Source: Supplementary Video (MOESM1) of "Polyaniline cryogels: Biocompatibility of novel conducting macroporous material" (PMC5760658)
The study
The authors make a soft, porous, electrically conducting gel from polyaniline and poly(vinyl alcohol) and test how mouse cells respond to its extracts and its surface.

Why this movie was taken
It belongs to the embryotoxicity test, which asks whether mouse embryonic stem cells differentiating spontaneously can form contracting heart-cell foci. Embryoid bodies (5 days old) from ES R1 cells, clone NK4, were seeded on native, unpurified cryogel and filmed on day 18 of overall differentiation. These cells carry an Nkx2.5-GFP reporter, meant to be expressed only in cardiomyocytes. The methods describe an inverted epifluorescence microscope for videos; the frames show one panel, bright signal on dark in a sepia tone, probably this GFP, but the paper does not label the channel. No clock, frame interval or scale bar is given. The paper's related still figure compares two images 0.3 s apart.

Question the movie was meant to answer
Do the differentiating cells on the cryogel show contractile movement or not, and if so, where and with what time pattern?

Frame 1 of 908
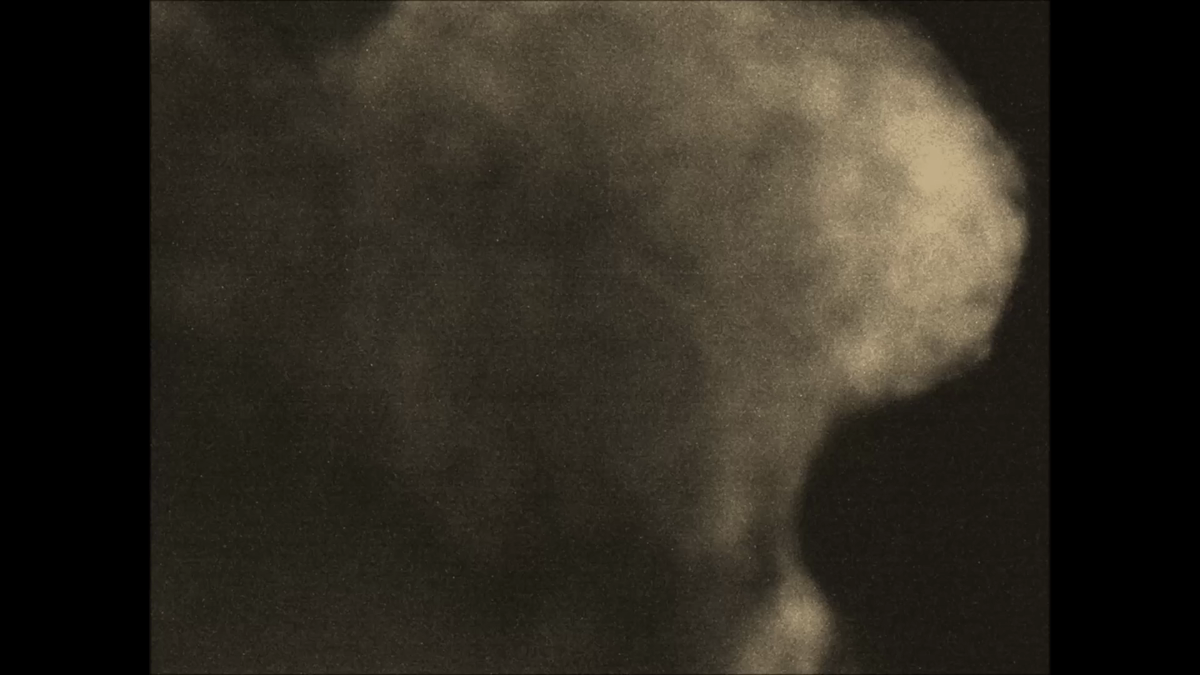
The stem-cell aggregate has, after 18 days of differentiation, become a thick mixed tissue on the polyaniline cryogel, and the question is whether part of it now works as heart muscle. As embryoid bodies differentiate, some mesodermal cells normally switch on Nkx2.5, an early cardiac transcription factor, then assemble sarcomeres and couple through gap junctions. Pacemaker-like cells fire spontaneously, calcium enters and is released from internal stores, and the linked cells shorten together, passively dragging their neighbours. Unpurified cryogel could block this by leaching residual reagents or acid, or by failing to support attachment.

In this frame the signal, probably Nkx2.5-GFP, is uneven: it is strongest in a rounded lobe bulging from the margin, weaker through the aggregate's interior, and moderate again in a small second lobe joined by a narrow neck of tissue. If this is the reporter, cardiac-committed cells are probably concentrated in the lobes, although greater thickness, out-of-focus light or autofluorescence could also brighten them. The smooth, continuous outline suggests a cohesive tissue rather than one breaking apart. Nkx2.5 marks cardiac identity, including progenitors, and not contraction, so one still frame cannot show beating. Rhythmic, reversible displacement of the lobe or neck would be the evidence.

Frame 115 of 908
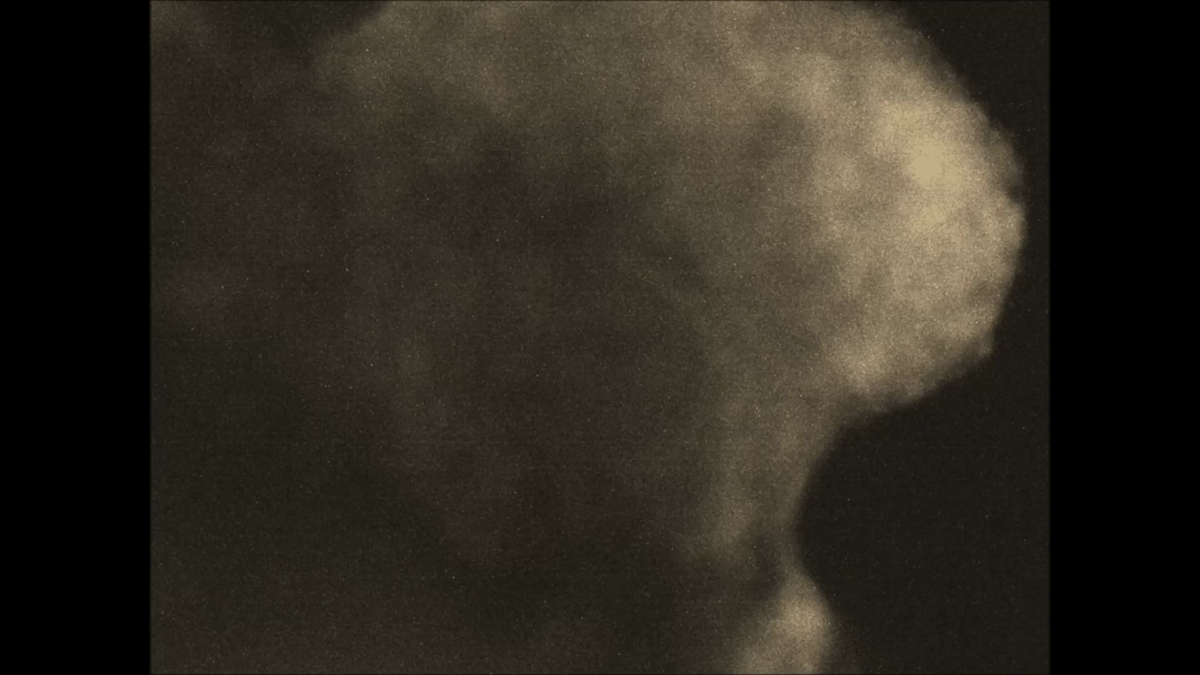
Part of the differentiated tissue contracts and releases here, so it already behaves like working heart muscle. It opens in a drawn-in shape, with the corner between lobe and neck pulled tight, and lets go by about frame 13. It rests until a full stroke near frame 63: the corner and the lobe's underside move up and inward by about 2 to 3% of the lobe's height, the lobe's upper part moves down toward them, and the second lobe is drawn the same way as the corner, about half as far. By frame 83 everything is back, and it stays at rest to 115.

The far interior does not move, so this is local shortening and not drift of the sample. Coupled cardiomyocytes are probably pulling in or behind the lobe's base, with the opening shape being the end of an earlier beat. The stable signal is expected if it is Nkx2.5-GFP, because the reporter marks cell identity and does not flash with calcium.

The camera renews its picture only about every ten frames, so a stroke fills one or two pictures and is easily missed.

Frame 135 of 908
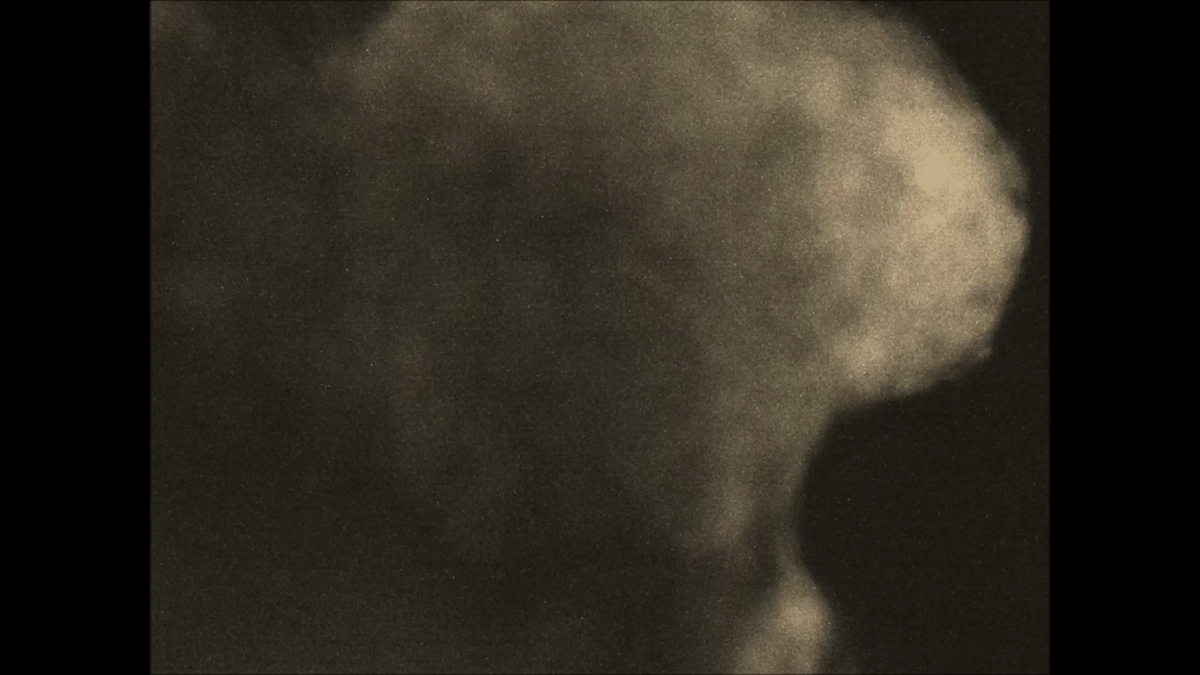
The tissue contracts again. It rests until about frame 124, begins to draw up slightly in the next camera picture, and is in full stroke at 135. The corner moves up and inward, the lobe's underside lifts, the upper lobe moves down and its upper outer edge pushes slightly outward. The second lobe is pulled toward the main lobe about 40% as far as the corner, while the centre of the lobe and the far interior stay in place. Opposite movements around a still centre rule out drift of the whole sample and are hard to explain by refocusing alone.

Coupled cardiomyocytes are probably shortening within the lobe or just behind its base, squeezing it from above and below. Nearly incompressible tissue would then bulge outward, and the neck and second lobe are probably dragged passively, although they could contain active cells.

This stroke comes roughly 69 frames after the one near 63 and repeats its shape, so a repeating pacemaker now looks likely. The shape has not yet returned. The lobe's brightness changes only slightly, so the reporter adds nothing about the beat.

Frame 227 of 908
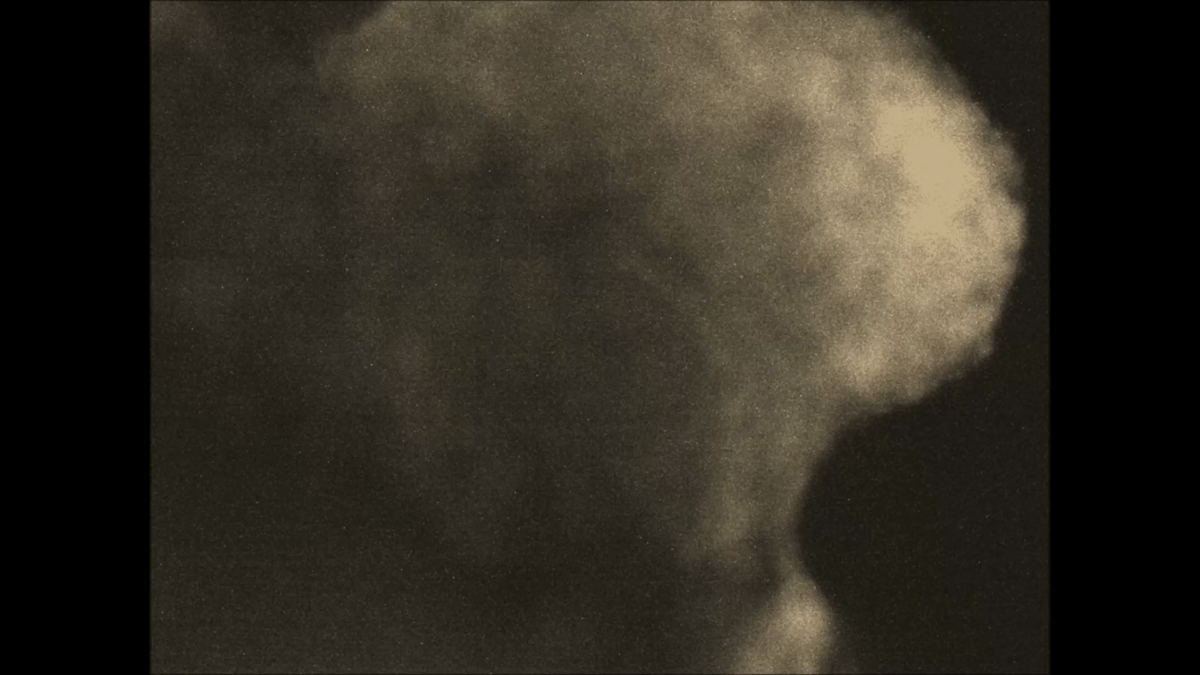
The tissue relaxes, contracts and relaxes again, which strengthens the case for cardiac beating. After the stroke at frame 135 the corner is fuller and the lobe's patches are back by about 145. The tissue rests, starts to draw up near 185, reaches its tight form near 195, and has released by 207, then stays at rest to 227. The second lobe follows the corner at a smaller size, the upper lobe moves the opposite way, and the far interior stays still. A local group of coupled cells is probably pulling in or behind the lobe's base, with elastic recoil restoring it between strokes.

This stroke comes about 58 frames after the last one, and no extra beat lies between, so one pacemaker source firing at a moderate, slightly quickening rate is the simplest reading.

At 227 the lobe brightens by about 7% with no movement, and the second lobe and upper tissue brighten slightly too. That points mainly to illumination, exposure or encoding, not to new reporter.

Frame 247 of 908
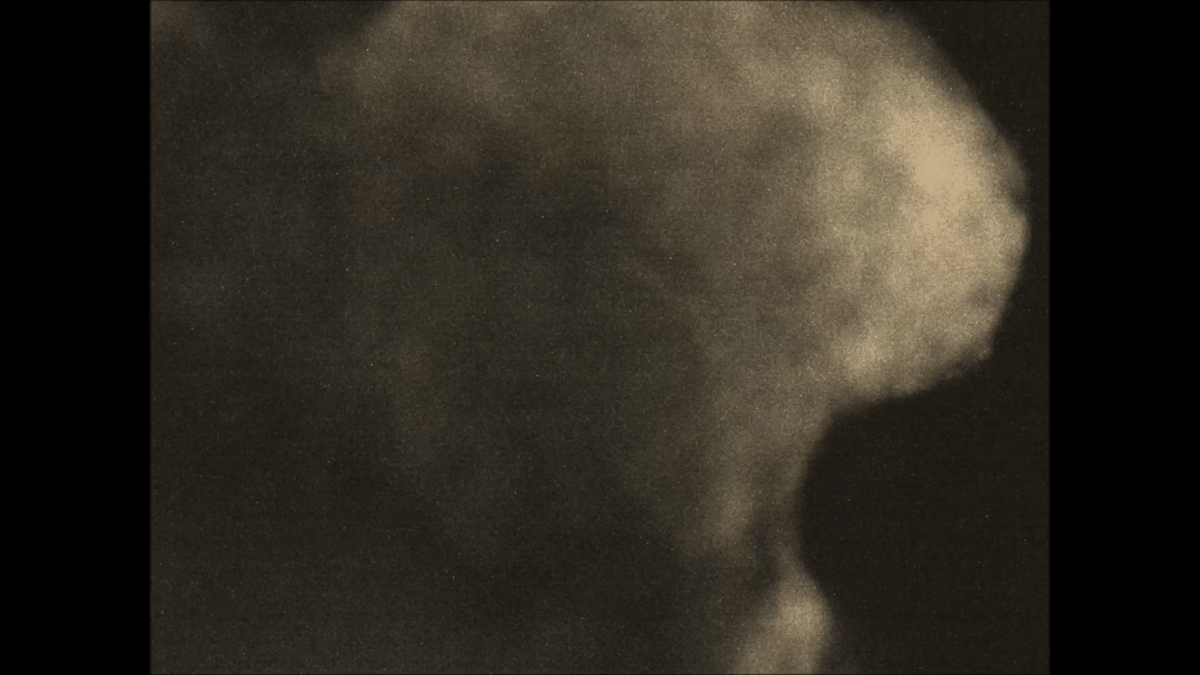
The heart-like tissue rests and then contracts once more, its fifth contracted shape counting the opening one. It keeps its relaxed form from frame 227 to about 246 and is in full stroke at 247: the corner tightens, the underside lifts, the upper lobe moves down and its upper outer edge pushes outward, as at 135 and 195. The second lobe is drawn the same way about 40% as far, and the far interior stays still, so whole-sample drift is again a poor explanation.

A rest followed by a fast, stereotyped change fits an excitable tissue. Pacemaker-like cells probably reach threshold, the action potential spreads through gap junctions, and calcium-triggered sarcomere shortening deforms the lobe. Slow remodelling would not switch so abruptly. The switch seems to take a frame or two only because a new camera picture arrives here; the true onset is known only to be shorter than about ten frames.

The strokes near 135, 195 and 247 are about 58 and 56 frames apart, and the one before was about 69, so firing is fairly regular and probably quickening. The lobe dims steadily from 227, before and during the stroke, so this is not a sign of contraction.

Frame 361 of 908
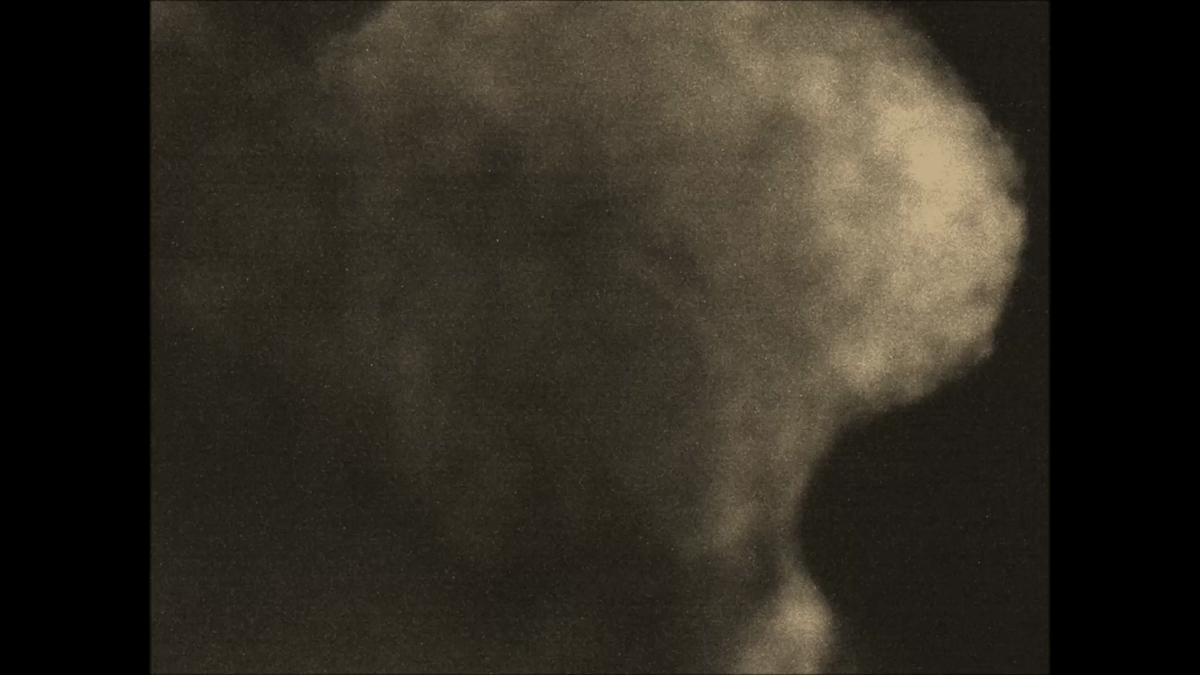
The tissue relaxes and contracts twice more, so the lobe keeps working as a reversible, excitable unit rather than tiring or locking into a contracture. The stroke at frame 247 has released by about 257. A full stroke follows near 297 and is gone by 309; another spans two camera pictures, near 339 and 349, and has released by 359, leaving the lobe relaxed at 361. In each, the corner and underside move up, the upper lobe moves down, and the second lobe follows the corner at a smaller size.

Return to nearly the same rest shape suggests that the cardiomyocytes clear cytosolic calcium, mainly by pumping it back into internal stores in heart cells generally, while stretched neighbouring tissue recoils.

The gaps are about 49 and 48 frames, after 58 and 56, so the pacemaker is regular from beat to beat and gradually speeding up. In the beat at 339 to 349 the second lobe moves in the first picture and the upper lobe in the second. That could be contraction spreading through the tissue, but a camera that reads its rows in turn would give the same order.

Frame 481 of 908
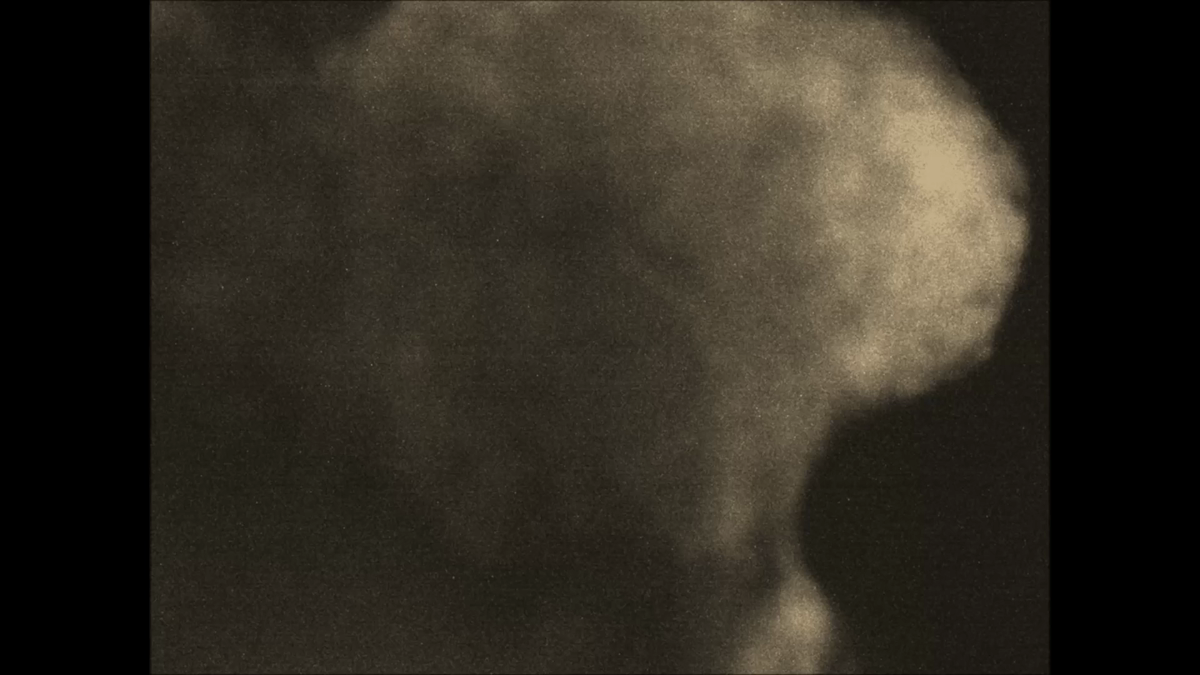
The cardiac-like tissue keeps beating, with two complete strokes and a third under way at the end. It draws up strongly near frame 389 and is almost back by 399, repeats this near 431 with release by about 451, and starts again near 471, still deformed at 481. Each stroke has the familiar form: corner and underside up, upper lobe down, second lobe following the corner less far, far interior still.

The gaps are about 45, 43 and 44 frames, shorter than the 48 to 49 before. One dominant pacemaker with successful spread to the lobe on every cycle is the simplest reading, and no failed or skipped beat appears.

The modest shape at 481 is the later half of a normal stroke caught across two camera pictures. The second lobe is already returning while the upper lobe is at its full displacement. A smaller change in one picture is therefore not evidence of a weaker beat or of fewer recruited cells.

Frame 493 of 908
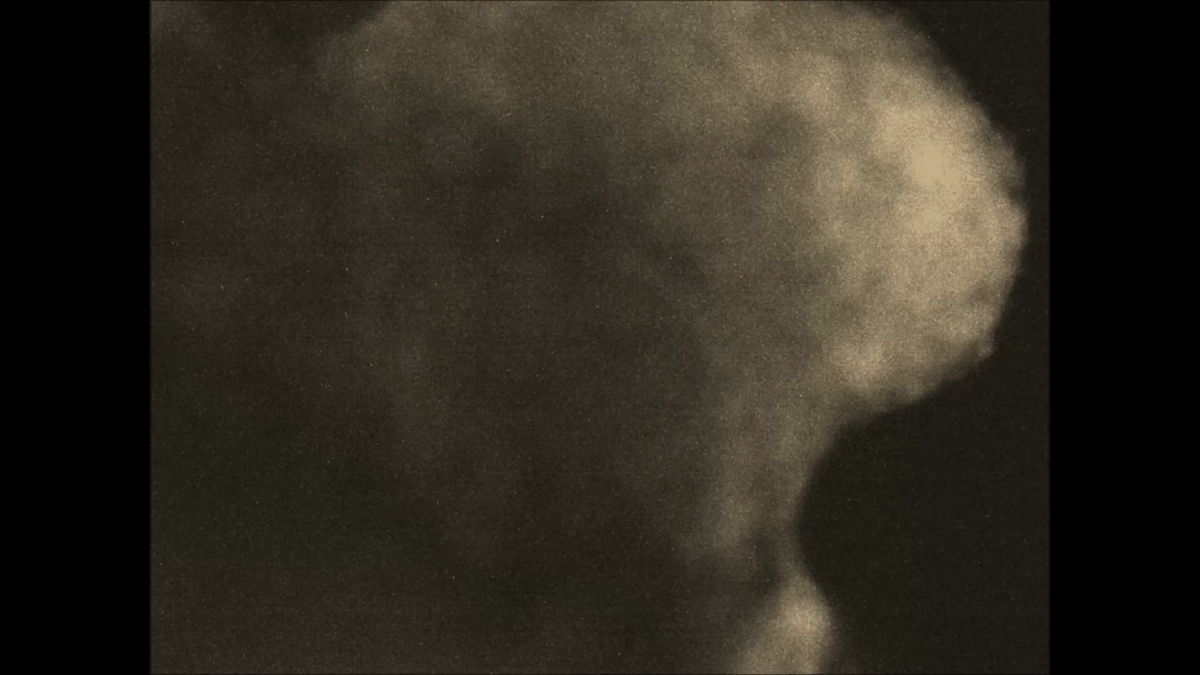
The cardiac-like tissue relaxes, completing the stroke seen at frame 481. By 491 the corner at the neck has filled out, the lobe's underside has dropped, the upper lobe has moved back up and its outer edge has drawn slightly in. This rest shape holds at 493. The second lobe, already mostly returned at 481, completes its return.

The release appears within one new camera picture, so it takes about ten frames or fewer. Calcium is probably leaving the cytosol, sarcomere crossbridges are detaching, and stretched neighbouring tissue is recoiling.

This is the tenth contraction so far, including the opening shape. The last gaps were about 43 to 45 frames, so the tissue now spends about half or more of each cycle near its rest shape. That leaves time for relaxation to complete before the next beat, and argues against contracture.

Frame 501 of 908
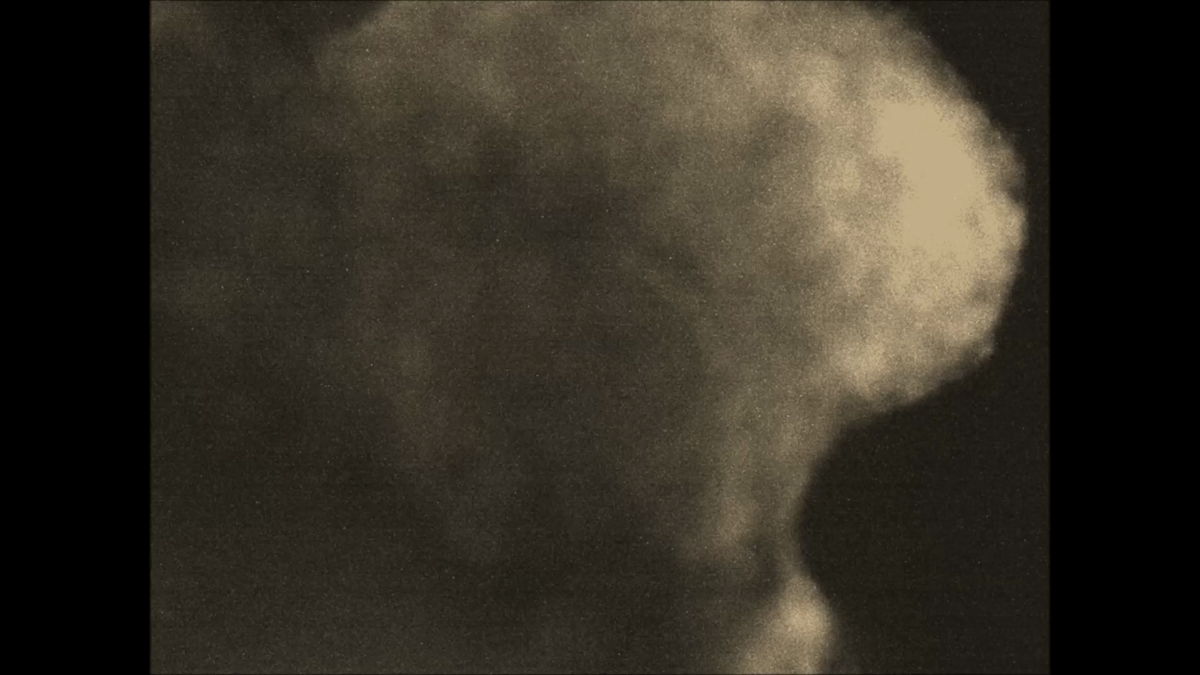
The cardiac-like tissue stays relaxed. The lobe's outer margin, its underside and the full corner at the neck hold their positions, and the patches inside it keep the same arrangement, so no new stroke begins. This fits the resting phase between beats, when heart cells generally keep cytosolic calcium low and most crossbridges detached while pacemaker-like cells drift back toward threshold. With recent gaps of about 44 frames, no beat would be due yet. The camera gives only one new picture in these eight frames, so this is a single further view of rest.

The signal nevertheless rises sharply, and the lobe's brightest patch spreads without the tissue moving. New Nkx2.5-GFP could not be made and mature this quickly, and the reporter does not report calcium. The main lobe, the second lobe, the upper tissue and the dim interior all brighten by about 12 to 15%, so illumination, exposure or video encoding is the likely cause rather than a local cell response. Shape remains the evidence for beating.

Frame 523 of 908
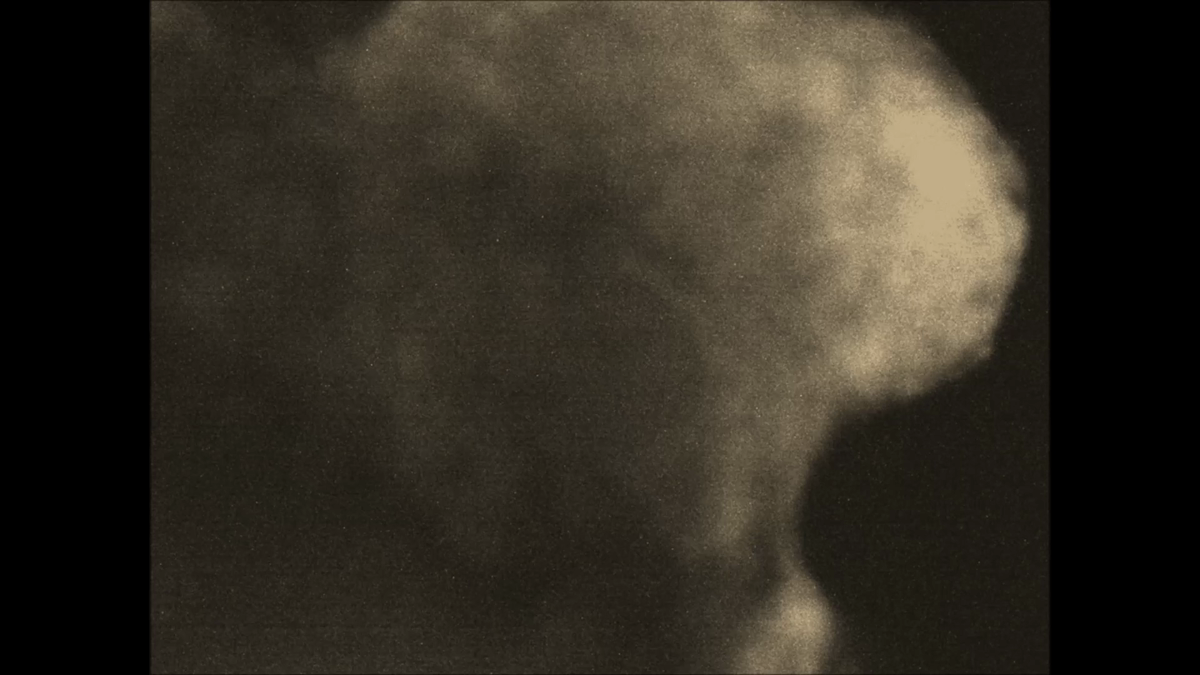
The cardiac-like tissue rests through roughly the first half of this interval and then contracts. From about frame 513 the corner, the underside and the second lobe are drawn up; by 523 the upper lobe has also moved down and its edge outward, while the second lobe is already partly back. The stroke is spread over two camera pictures, so each shows only part of a normal beat, and the small change at 523 does not mean a weak one. It has not yet released.

The beat comes about 41 frames after the last, close to the recent gaps of 43 to 45. Regular firing from one dominant pacemaker, still quickening slightly, therefore fits better than irregular firing.

Within the stroke, the second lobe and neck lead and the upper lobe follows. Conduction through coupled cells could do this, but so could row-by-row camera readout, so I do not read a direction of spread from it.

The signal fades gradually from its jump at 501, through rest and stroke alike, so this dimming is not caused by contraction.

